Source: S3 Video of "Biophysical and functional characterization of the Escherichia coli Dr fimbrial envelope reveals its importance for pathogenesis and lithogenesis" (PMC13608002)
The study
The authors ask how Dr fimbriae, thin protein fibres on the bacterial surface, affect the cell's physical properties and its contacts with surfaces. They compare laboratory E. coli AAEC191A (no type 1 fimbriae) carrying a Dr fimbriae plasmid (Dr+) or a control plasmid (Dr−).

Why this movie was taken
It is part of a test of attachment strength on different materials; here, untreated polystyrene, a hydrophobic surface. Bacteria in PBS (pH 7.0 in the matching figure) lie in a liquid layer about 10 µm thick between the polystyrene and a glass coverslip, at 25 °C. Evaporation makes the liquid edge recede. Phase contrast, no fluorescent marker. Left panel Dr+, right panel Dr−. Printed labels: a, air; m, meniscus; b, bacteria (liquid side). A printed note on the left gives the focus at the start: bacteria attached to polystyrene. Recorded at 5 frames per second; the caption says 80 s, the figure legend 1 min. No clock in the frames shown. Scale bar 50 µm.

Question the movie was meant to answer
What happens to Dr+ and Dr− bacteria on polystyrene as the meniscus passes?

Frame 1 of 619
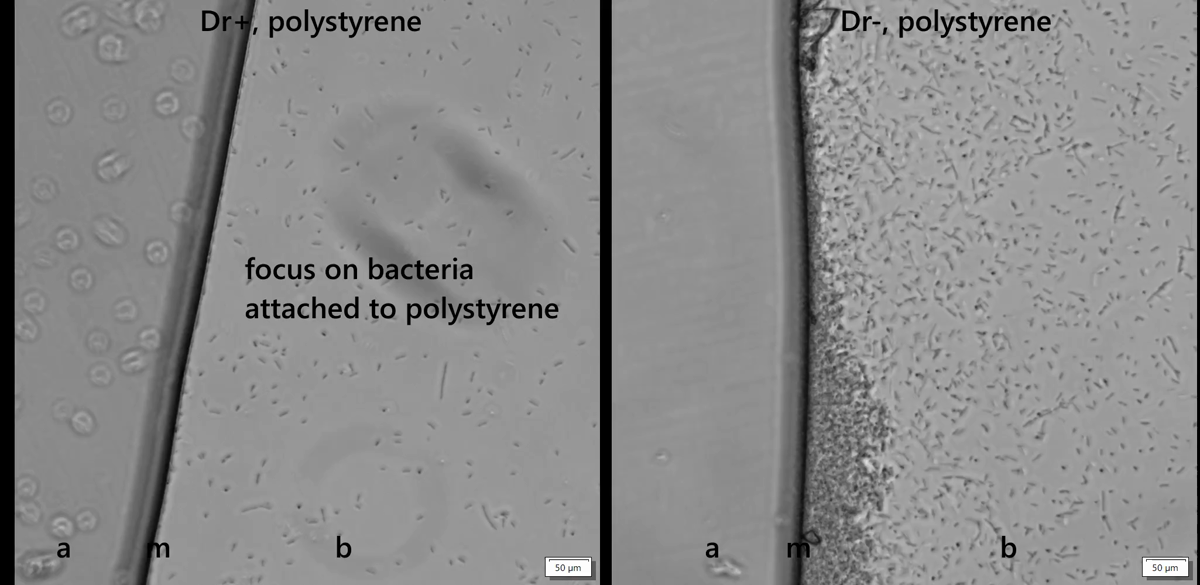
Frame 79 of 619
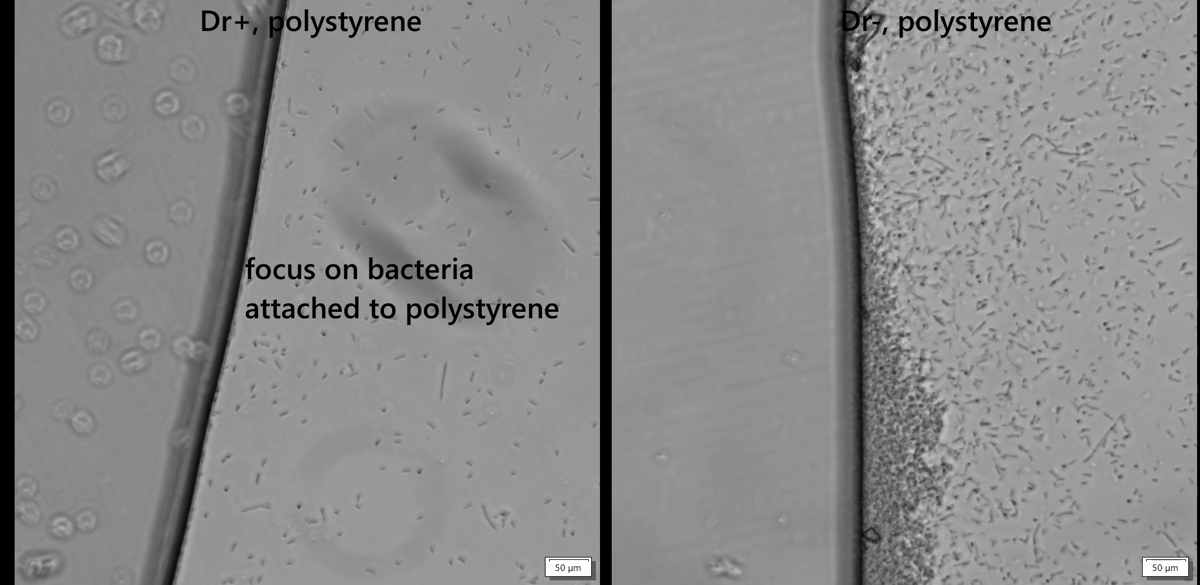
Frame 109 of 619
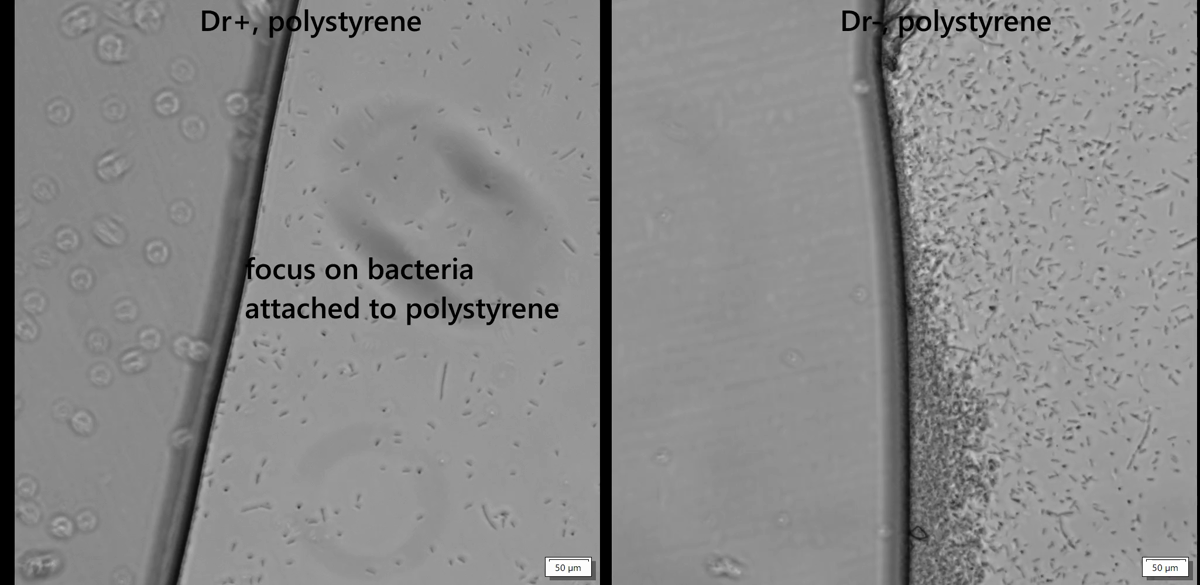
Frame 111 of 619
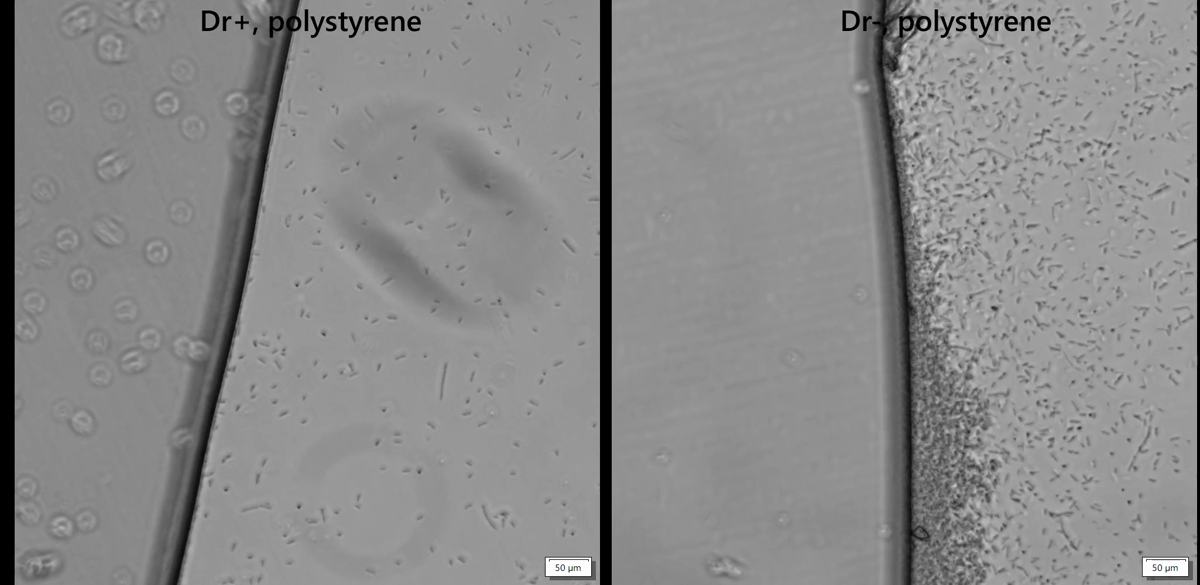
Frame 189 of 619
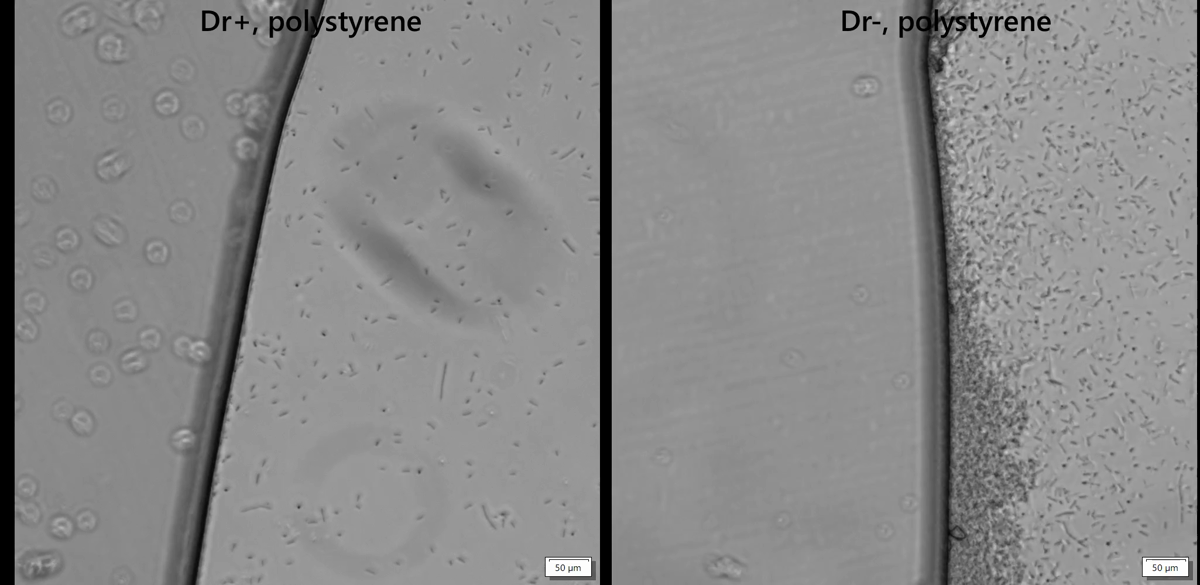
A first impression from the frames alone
Dr+ cells removed from plastic do not pile up at the edge, so they may be transferred to the glass. Seen: the edge crosses dozens of plastic-bound Dr+ cells, yet no crowd like the Dr− band forms on its liquid side. Bodies left on glass are often groups. Inference: removed cells could be hidden in the dark border, carried off in the liquid, or pressed against the glass by the narrowing wedge and caught there, possibly on cells already held. If so, some of the apparent retention on glass would be redeposition. No transfer event is visible.

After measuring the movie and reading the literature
Fimbriated bacteria ride the water edge onto glass
As the drying water edge strips Dr-fimbriated bacteria off plastic, bodies travel with the edge and bacteria are left, often in clumps, on glass spots that looked bare before; the authors themselves report this as transfer to the glass.

What could not be shown comes first. No bacterium was followed from plastic to glass, and an automatic link between riders in the edge and bodies left behind did no better than chance at 6 pixels (7 of 21 bodies, 28% of random spots) and only modestly at 4 pixels (8 of 21, 19%). The plastic origin is therefore an inference.

The observation itself stands. In one Dr+ recording, 125-144 plastic-bound bacteria, depending on threshold, were swept. None was seen in focus on the plastic afterwards, and no crowd formed in the liquid as it does for Dr−.

With contrast stretched, the dark border is not empty. On its glass side 43 of 59 long tracks moved more than 20 pixels with the edge, against 0 of 22 in the liquid and 0 of 48 on glass behind. By eye, one rider travels, is caught, and is left as a fixed body. So the first reader's 'no transfer event is visible' is too strong for the last step, and right for the whole path.

Were the bodies already on the glass? Some were: 5 of 21 lie on a sharp earlier glass mark, where about one would be expected by chance. During the focus sweep, glass cells under water are plainly visible; of 14 later bodies in two windows I class 2 on such a cell, 4 as ambiguous and 8 on glass that looked bare. Nor do bodies sit opposite plastic cells: 13.4 pixels to the nearest one, 13.0 at random. Capture by the slanting water surface and stranding on glass fits best. Dragged glass cells are the main rival and probably contribute. The physical cause was not tested.

The source paper states the same: detached Dr+ cells were transported within the meniscus, gathered at the wetting arm on the coverslip and adhered there. The finding is real and already reported. I read the Fig 6 legend and the capillary model; the Fig 6 image was not available. No other paper was opened, and six searches showed nothing closer.

One caution remains, about S2. The paper's force estimate uses 67% of Dr+ cells remaining on glass. In that movie cells are visibly gathered into groups. Only 48% of 93 original cells had a body within 5 pixels afterwards, or 16-44% in a stricter segmentation that depends on threshold. Rotated or merged cells count as lost in this test and the authors' counting method is unknown, so it does not contradict them. Matching individual cells before and after the edge would settle how many truly held.

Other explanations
(a) Retention only, all bodies being earlier glass cells: 5 of 21 (6 of 25) fit; 8 of 14 stand on glass that looked bare. About 0.03. (b) Unmoved plastic cells that look displaced in focus: body-to-plastic-cell distance is median 13.4 px against 13.0 px at random, so no match. About 0.01. (c) Riders and deposits are mainly glass cells dragged some micrometres, or surface floaters: such dragging is seen in S2, and would also give deposits on bare glass; few glass cells are visible ahead in S3, but the failed linking test leaves room. About 0.07. (d) Cells lost into bulk liquid: no crowd seen; a share cannot be excluded. (e) Tracking artefact: control strips 0 of 22 and 0 of 48; riders drift and merge along the edge. About 0.01.

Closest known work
PMC13608002 (opened, source): nearest and the same: transport in the meniscus and adhesion to glass, same movie. Left as extra here: only the counts and tracks. No other paper was opened. From abstracts only: PMC5460265 (air bubbles disrupting Pseudomonas biofilm; removal, no transfer to a facing wall stated) and PMC7804455 (polysaccharide microparticles bridging a gap at an evaporating meniscus; not cells). Six searches gave nothing closer.

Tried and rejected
Against or neutral: automatic rider-to-body linking not above chance at 6 px (7 of 21 against 28%; more than 20 px of travel, 5 of 21 against 21%), modest at 4 px (8 of 21 against 19%; more than 20 px of travel, 6 of 21 against 14%). Bodies do not match plastic cell positions, so there is no straight-across transfer. 5 of 21 bodies fit true retention. Identity is lost as cells enter the dark border at the plastic line. Straightened montage unreadable. Cell mass balance abandoned: halo and grouping make 3832 px of body area anything from about 70 to 96 cells. The S2 first segmentation included halo fragments and was redone. Fig 6 image unavailable.

